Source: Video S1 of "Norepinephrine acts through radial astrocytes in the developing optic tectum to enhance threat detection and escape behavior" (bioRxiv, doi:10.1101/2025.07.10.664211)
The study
The authors image calcium in the optic tectum of living Xenopus laevis tadpoles and, with drugs, visual stimuli, electrophysiology and behaviour, test how norepinephrine (NE) affects tectal radial astrocytes, neurons and visual processing.

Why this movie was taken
It is part of the resting-state tests, without visual stimulation. Albino tadpoles (about stage 46-48) express GCaMP6s (grey, brighter when calcium rises) from injected mRNA; both tectal neurons and radial astrocytes can be imaged. The animal is paralysed and embedded in agarose, with a small incision above the tectal ventricle to let drugs in. Two-photon z-projection through 150 µm depth of the right tectal hemisphere. Left panel: tetrodotoxin (TTX, 1 µM), which blocks neuronal action potentials. Right panel: the subsequent recording after NE (100 µM) was added, still in TTX. The panels were recorded one after the other but play side by side. The printed clock runs from 1 to 146 s, about 1 s per frame; whether it counts from NE addition is not stated. No scale bar.

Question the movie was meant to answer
With neuronal spiking blocked, does adding NE change calcium activity in the tectum, and if so in which cells?

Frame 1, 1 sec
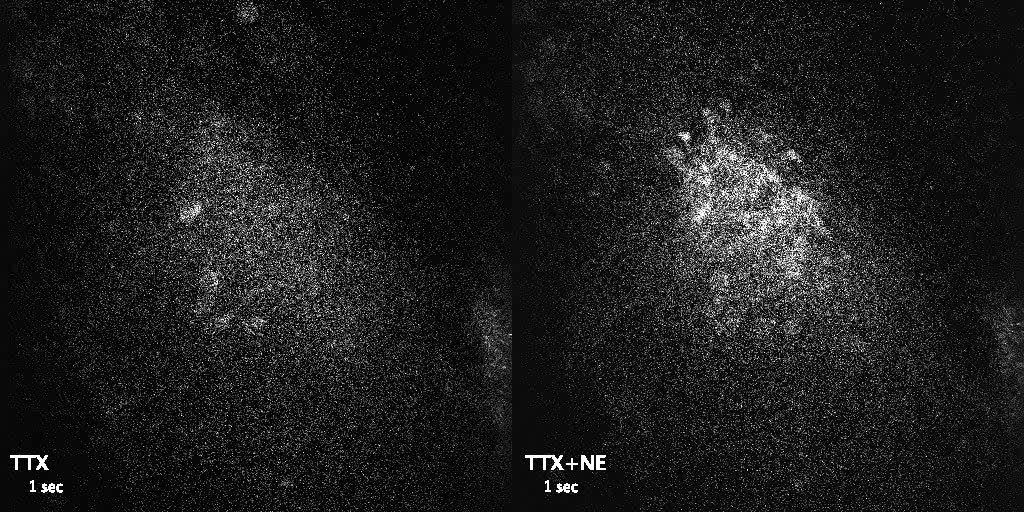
The tadpole's optic tectum receives retinal axons in its neuropil, where they synapse on the dendrites of tectal neurons whose somata are packed nearer the ventricle. Radial astrocytes span both layers: their cell bodies line the ventricle, and each sends a process through the neuropil to endfeet at the pial surface. Norepinephrine normally reaches the brain from locus coeruleus axons during arousal; in zebrafish radial astrocytes and mammalian astrocytes it raises calcium largely through α1-adrenergic receptors, Gq and IP3-driven release from internal stores. TTX closes off sodium spikes, so a calcium rise that survives it need not be relayed by firing neurons, although spike-independent transmitter release or calcium entry remains possible.

Under TTX alone the tectum is quiet, with low, diffuse GCaMP6s signal and a few isolated brighter spots about the size of cell bodies. In the NE recording, calcium is already high at the first frame across a broad, patchy territory in one part of the hemisphere, so the onset of this response is not captured here. Many neighbouring structures are raised together, which would suit a radial astrocyte population, but the depth projection superimposes somata and processes, so I can't yet assign the signal to a cell type.

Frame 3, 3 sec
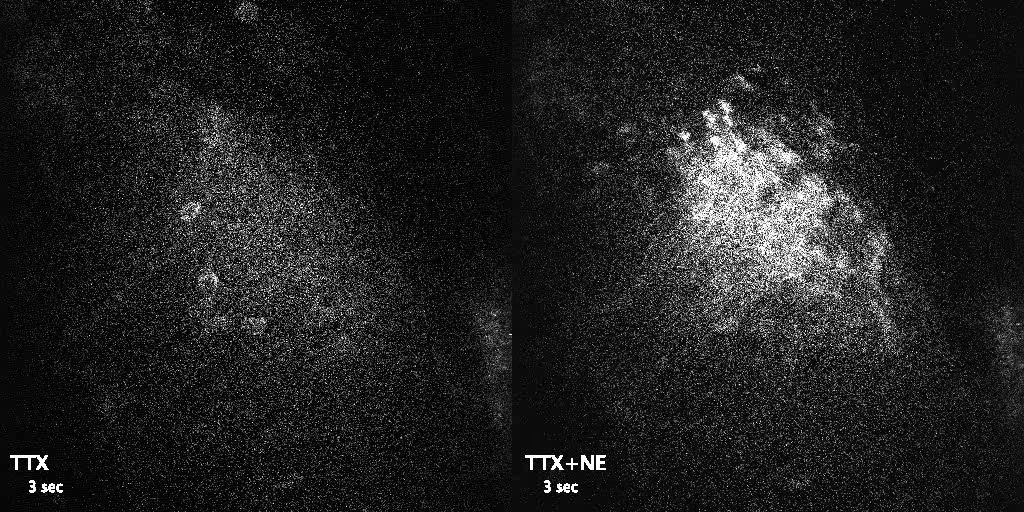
The NE-exposed tectum is still recruiting calcium: within two seconds the active territory brightens and roughly doubles in area, so the first frame caught a response partway up its rise. The core intensifies first, with compact knobs along its border. New patches then appear beyond it, extending along one flank of the hemisphere. Under TTX alone, the same few cells stay visible, some as rings, as expected for somata with GCaMP6s largely excluded from the nucleus. Their pear shape, with fine processes running from some of them into the neuropil, identifies them as probable tectal neurons. Most can still be made out in the NE recording, but none gains contrast as the territory around them spreads.

Such a coordinated, seconds-long expansion without sodium spikes suits receptor-driven store release in a network of radial astrocytes, and the knobs could be their endfeet or process swellings. The outward order may reflect NE diffusing from the incision, cell-to-cell spread through gap junctions or ATP, or simply different response latencies. Neuronal processes in the neuropil could still contribute.

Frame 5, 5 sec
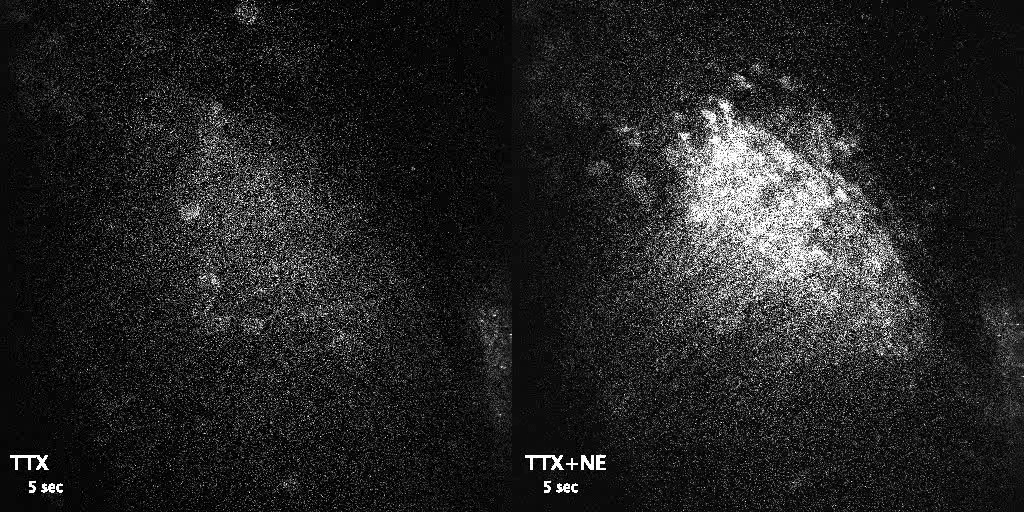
The NE response is now filling in as well as spreading: calcium rises in the gaps between the earlier patches, so the separate hot spots merge into a nearly continuous field. That field also lengthens along the flank and ends there at a smooth, sharp edge, probably an anatomical boundary such as the neuropil margin or the pial surface. The core stays high while its surroundings join, so this is sustained recruitment and not a narrow wave passing through.

The fine-grained fill would suit the dense side branches of radial astrocyte processes, each cell reaching its own IP3 threshold slightly later than its neighbours, but neuronal dendrites and axons share that space. Two of the probable neurons lose their outline by 5 s; their somata dim slightly while the tissue around them brightens, so they are not sharing the rise and may be losing calcium, although a small shift in depth could contribute. Outside the field, a few faint, rounded, soma-sized structures become clearer, and their identity is open. The first knobs keep their places, and a few fainter ones appear beyond them. Under TTX alone, the few visible cells only flicker.

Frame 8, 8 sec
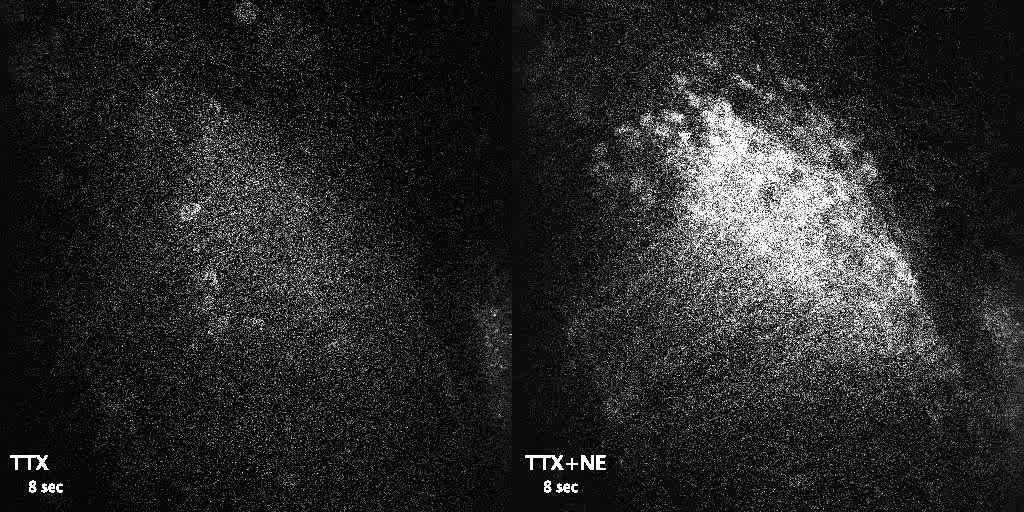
The NE response is still growing, and compact swellings now join it. A loose arc of knobs lights up outside the dense field, curving around its end and partly along the sharp-edged flank. They stand apart from one another while the field behind them is almost continuous, as bulbous radial astrocyte endfeet at the pial surface would, with the field made of their fine processes in the neuropil. Small cell bodies could look similar in this projection.

Inside the field, calcium is more even, but a few roughly soma-sized dark spots stand out as their surroundings brighten. These are probably neuronal somata, vessels or poorly labelled cells that do not share the rise. A weaker, faintly streaked signal also extends away from the sharp edge, possibly in processes running toward the ventricle. Growth is gradual, with the core staying high, which suits continued receptor-driven release. Under TTX alone, the same few ring-shaped cells persist without recruiting others.

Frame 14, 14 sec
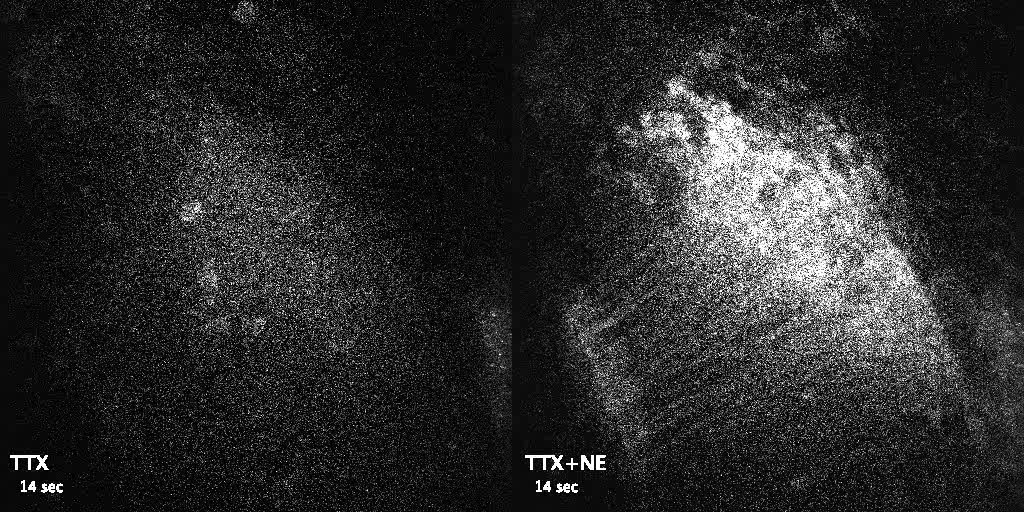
The NE response now shows its cell type: calcium is rising along whole radial astrocytes, from neuropil to ventricle. Fine parallel streaks sharpen from the dense field across the cell-body layer, and the band where they end brightens progressively along the opposite edge, probably the somata lining the ventricle. This long, parallel, layer-spanning architecture fits radial astrocytes far better than neurons. The probable neurons give the opposite result: the two that still stood out at 5 s fade toward their surroundings by 14 s.

The neuropil rose first and the ventricular band lagged, reaching half its height only near 12 s, about when the neuropil had peaked. Fine processes, with much membrane around little cytoplasm, may reach the release threshold sooner, with calcium or IP3 then spreading toward the soma; process-to-soma spread over several seconds is known in mouse hippocampal astrocytes during arousal [PMC11089000]. A late ventricular rise also weakens simple NE diffusion from the ventricle as the cause of the order. Meanwhile the core eases slightly, while the field extends farther along the pial flank. Under TTX alone, no radial pattern appears.

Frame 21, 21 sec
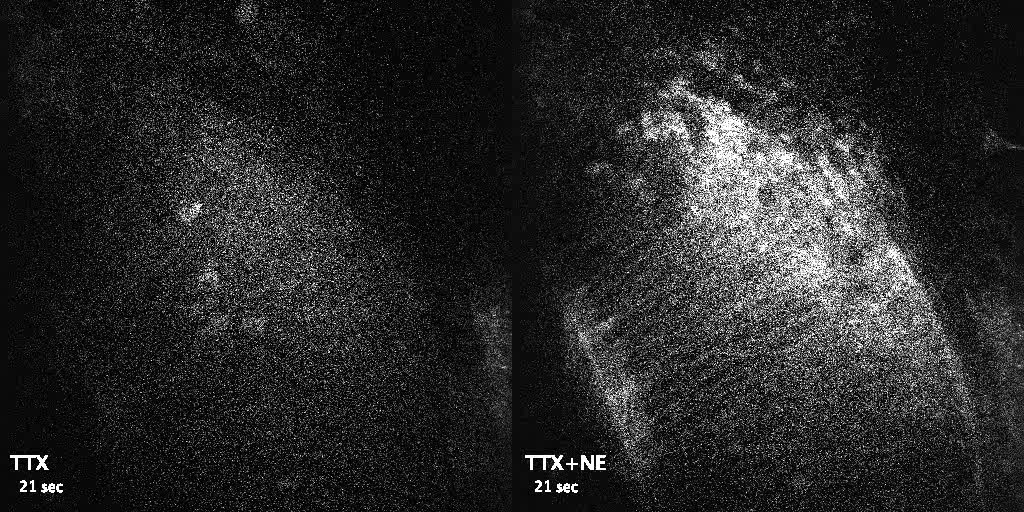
The radial astrocyte response is now shifting along the hemisphere: calcium eases where it began while whole cells farther along stay active. The ventricular band brightens and fills out over these seconds, and the parallel processes crossing the cell-body layer show over a wider stretch. Opposite them, a thin line of raised calcium lengthens along the sharp edge. This line probably consists of endfeet lining the pia, which favours the pial surface for the boundary I had left open. Soma band, processes and endfoot line now frame the full radial span.

The early neuropil core declines gradually and breaks into patches, as pumps clear calcium and stores or IP3 receptors probably become less available. Clumps along the flank stand out again, so the softening I noted was partly masking by the bright field. Outside the tectum, an isolated angular cell with a process lights up, possibly meningeal. Under TTX alone, the same few somata persist without spread.

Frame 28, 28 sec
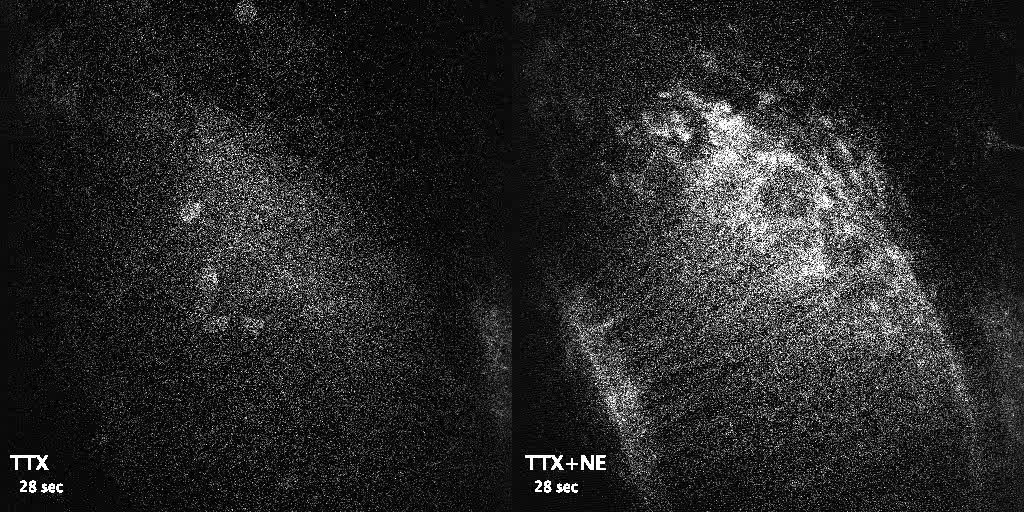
The radial astrocyte response is now ending unevenly: calcium falls first in local neuropil territories while the ventricular somata stay active. Within the early core, a small spot has stayed dark throughout, probably a soma or vessel that does not share the rise. From about 21 s the neuropil beside it, until then nearly as active as its neighbours, dims in several places that merge by 28 s into a rounded patch about two and a half somata wide, edged by still-high calcium. Because this tissue had been active, a fixed vessel or unlabelled cell cannot explain the loss. It probably marks early recovery spreading through a group of neighbouring processes, from store release into clearance. A vessel widening or a slight shift in depth could contribute, though surrounding structures keep their places.

The surrounding core breaks into clumps, and elongated elements parallel to the pial edge stand out as the diffuse signal drops, perhaps larger processes or endfeet. The ventricular band brightens slightly before levelling off, and radial streaks remain, so somata are outlasting the fine processes. The possible meningeal cell dims. Under TTX alone, the same few somata persist without spread.

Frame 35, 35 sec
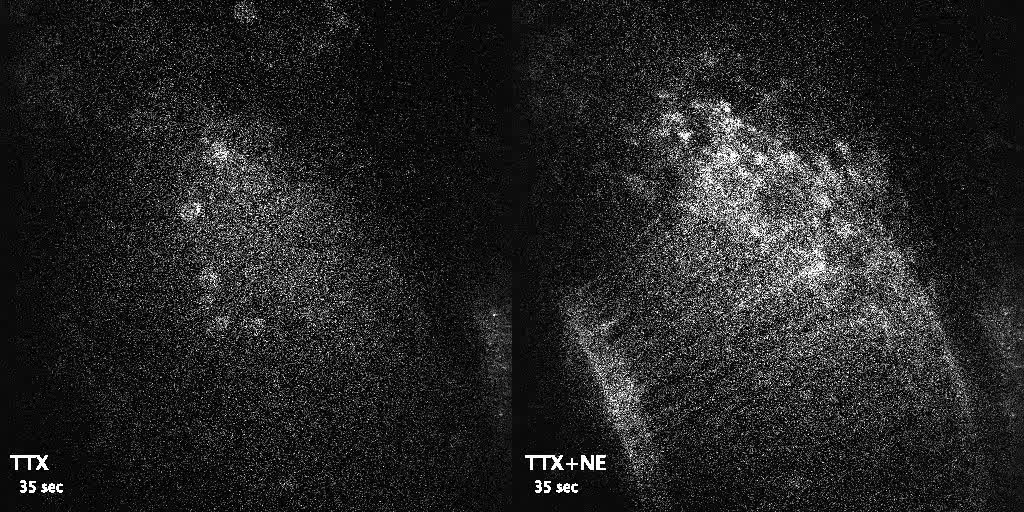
The radial astrocytes are now clearing calcium across most of the neuropil at once. The diffuse signal, already below half its peak, falls gradually, and the rim around the dark patch fades toward the patch's own level. The patch itself barely widens, so the outward-spreading recovery I proposed either stalled or was only an early local lead in a more general decline. Small bright clumps at the border and within the field outlast the fine processes between them, perhaps because thicker processes or endfeet clear calcium more slowly, or still release it. The ventricular band remains bright and radial streaks still cross the cell-body layer, while the pial line weakens. Somata thus still lag behind the neuropil, in decay as in onset.

Under TTX alone, one additional soma-sized cell brightens from 32 seconds and is near its peak at 35, with another fainter one farther off. Spike block therefore leaves occasional single-cell calcium rises, probably from store release or calcium channels, but their neighbours do not join in.

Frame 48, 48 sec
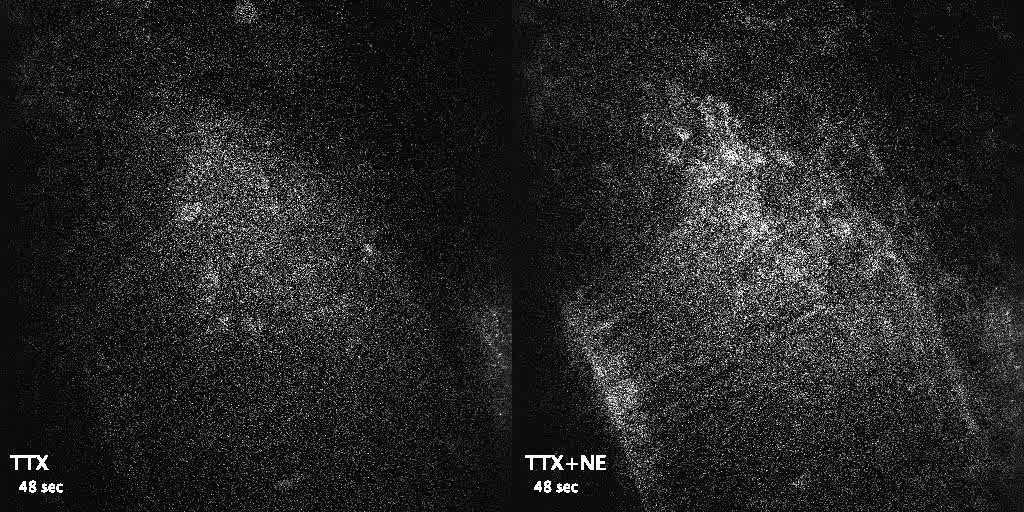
The radial astrocytes are still clearing calcium from the neuropil while their somata hold most of their elevation. Recovery is most advanced nearest the pia: diffuse signal there falls gradually, and by 46 to 48 seconds the dark patch loses its outer rim and opens into this dim zone, while neuropil toward the cell-body layer stays moderately raised. This fits a general decline better than a spreading recovery front. A few clumps remain, but most fade. The thin pial line is still visible and stands out as its surroundings dim, so endfeet there probably retain some calcium.

Since 35 seconds the neuropil has lost nearly half of its remaining rise, but the ventricular band less than a tenth, and radial streaks still cross the cell-body layer. Somata therefore recover much more slowly, perhaps because their small surface for their volume slows calcium extrusion, or because release continues there. The probable neurons seen under TTX do not reappear as the bright field fades, so they were not merely masked by it. The neuropil decay probably combines calcium pumping with waning release, although NE presumably remains in the bath.

Under TTX alone, the cell that brightened at 32 seconds is dark again by 39, and two other brief spots appear separately. These isolated events do not recruit neighbours.

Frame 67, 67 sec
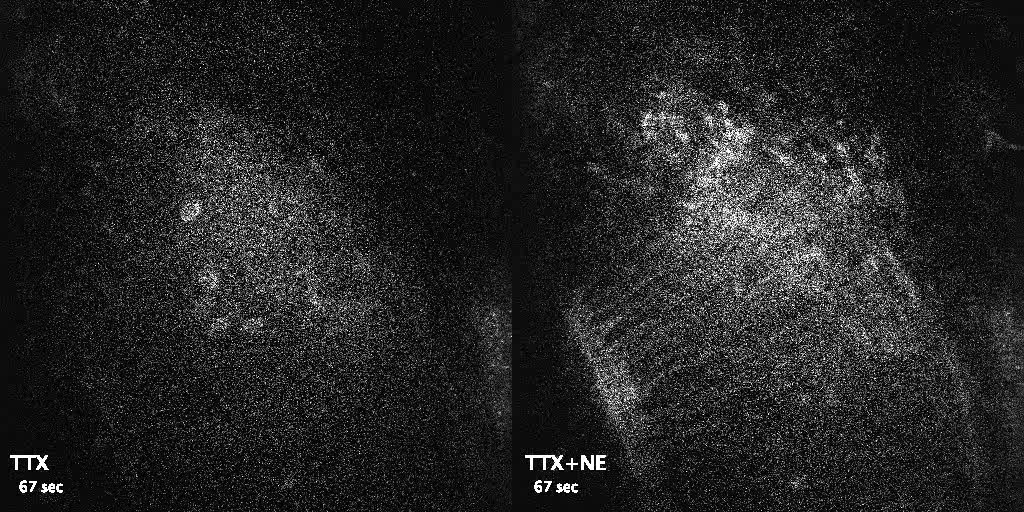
The radial astrocytes are starting a second calcium rise, so the decline I described was a trough between episodes and not a final recovery. Calcium is low and patchy until about 54 seconds. From 57 to 61 seconds, knobs at the end of the field brighten and the neuropil beside them fills in. By 64 to 67 seconds separate knobs stand out there, and others appear in an arc along the pial side, where part of the endfoot line also strengthens. The dim zone left by the dark patch partly refills.

The return to similar sites suggests that these processes or endfeet have low thresholds. With NE presumably still bound, refilled stores and IP3 receptors recovering from inactivation could permit renewed release; continuing NE diffusion is another possibility. The ventricular band stays raised without a matching surge, and radial streaks persist, so somata seem to integrate over longer times. The possible meningeal cell brightens again too.

Under TTX alone, ring-shaped somata persist and brief spots fade, with no coordinated recurrence.

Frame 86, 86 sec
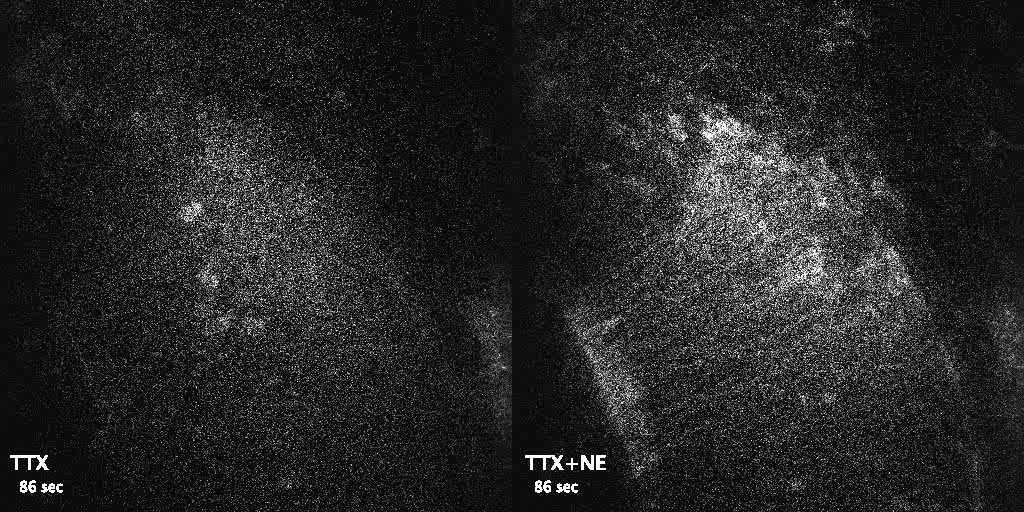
The radial astrocytes do not repeat their first, broad response; the second rise levels off at about a third of its size, and within it local calcium events peak at different times. The outlying knobs are strongest around 70 seconds, but the neuropil as a whole holds a plateau from about 70 to 86. As most knobs soften, a compact patch at the nearby neuropil margin intensifies from about 73 seconds, extends a short way along that margin and is still high at 86. Separately, a patch deeper in the neuropil and a stretch at the pial edge build from about 77 seconds and remain raised at 86. My "second episode" is therefore better read as overlapping, asynchronous activity in process territories or endfeet, probably because cells' stores and IP3 receptors recover on different schedules under sustained receptor drive.

The ventricular band stays raised without matching these events. A short streak reaching inward from it is probably one astrocyte's proximal process. Radial streaks persist.

Under TTX alone, isolated spots appear briefly at separate sites around 70, 73 and 83 seconds, without recruiting neighbours.

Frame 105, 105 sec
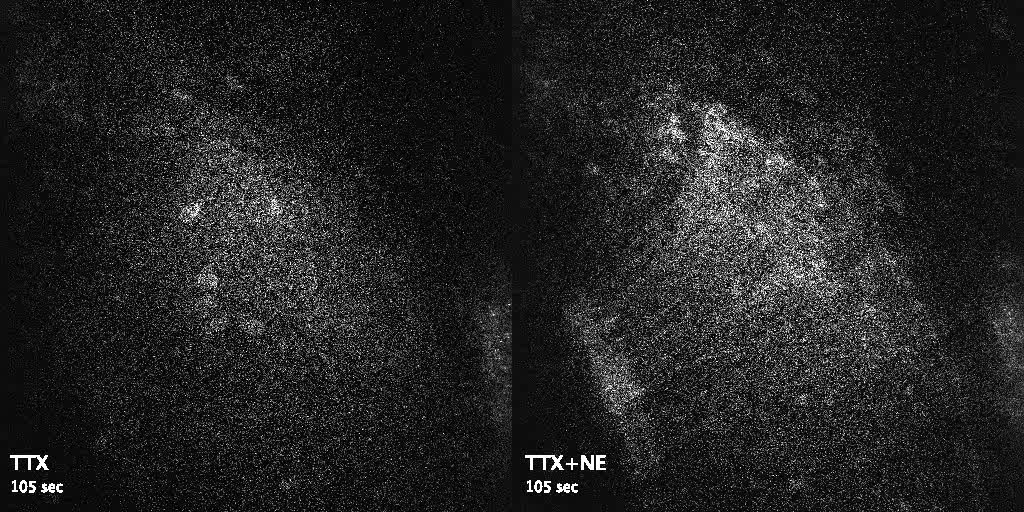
The radial astrocytes keep a moderate calcium elevation while the local events within it become smaller and briefer. At the end of the field, outlying knobs flare around 89 seconds, fall by 92 and partly return by 102 to 105, so these probable endfeet or process swellings can reactivate within roughly 10 to 15 seconds. The deeper neuropil patch contracts to a compact spot by 95 seconds, persists to 102 and has blurred into the background by 105. Its contraction suggests that release outlasts clearance at one small site, perhaps a thicker process or a dense store. The pial-edge stretch declines steadily.

The ventricular band remains raised but slowly weakens, and its inward streak fades, with no surge matching the knobs. Somata and distal processes are thus still behaving partly independently.

Under TTX alone, an elongated spot at the tissue margin appears near 99 seconds and fades within about six, then another cell-sized spot brightens at 105. Neither recruits neighbours.

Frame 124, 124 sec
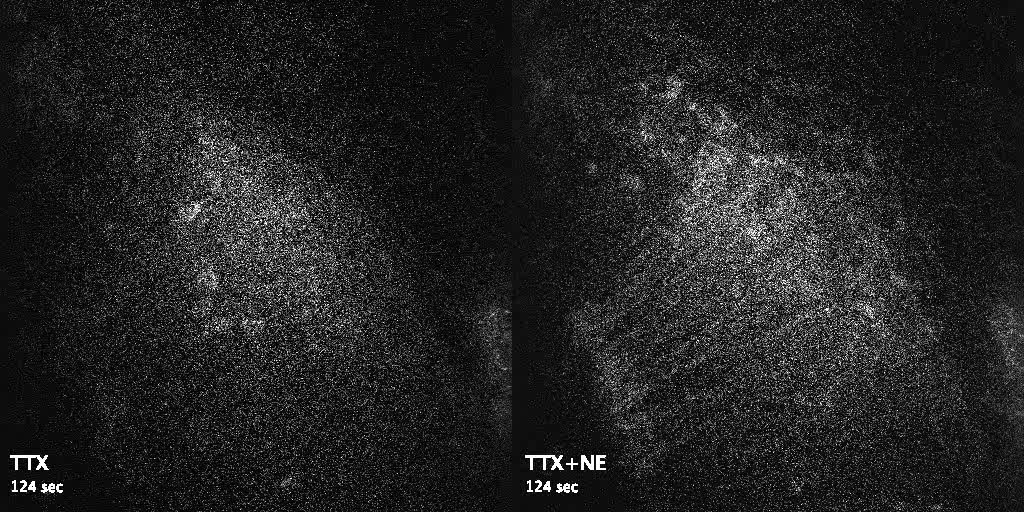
The radial astrocytes are losing their somatic calcium elevation, while their processes still produce small, scattered events. The ventricular band continues a decline already under way at 105 seconds, and its fall is now faster: it passes half of its maximum near 115 seconds and is a weak, diffuse strip at about a third by 124. The somata, the slowest compartment throughout, are thus finally recovering, probably as pumps overtake waning IP3-driven release. Radial streaks remain visible over a broad stretch of the cell-body layer but keep losing contrast, so calcium in these processes is probably subsiding along with that in the somata.

In the deeper neuropil, a patch strengthens by 111 seconds and is gone by 115, leaving a more even field. Activity near the end of the field shifts from the neuropil margin at 108 to a few outlying knobs by 121 to 124, consistent with separately recovering release sites.

Under TTX alone, the cell-sized spot from 105 seconds fades, and a soma lights up from 110 to 114 at the site that flashed at 32 to 38 seconds, probably the same cell, again without recruiting neighbours.

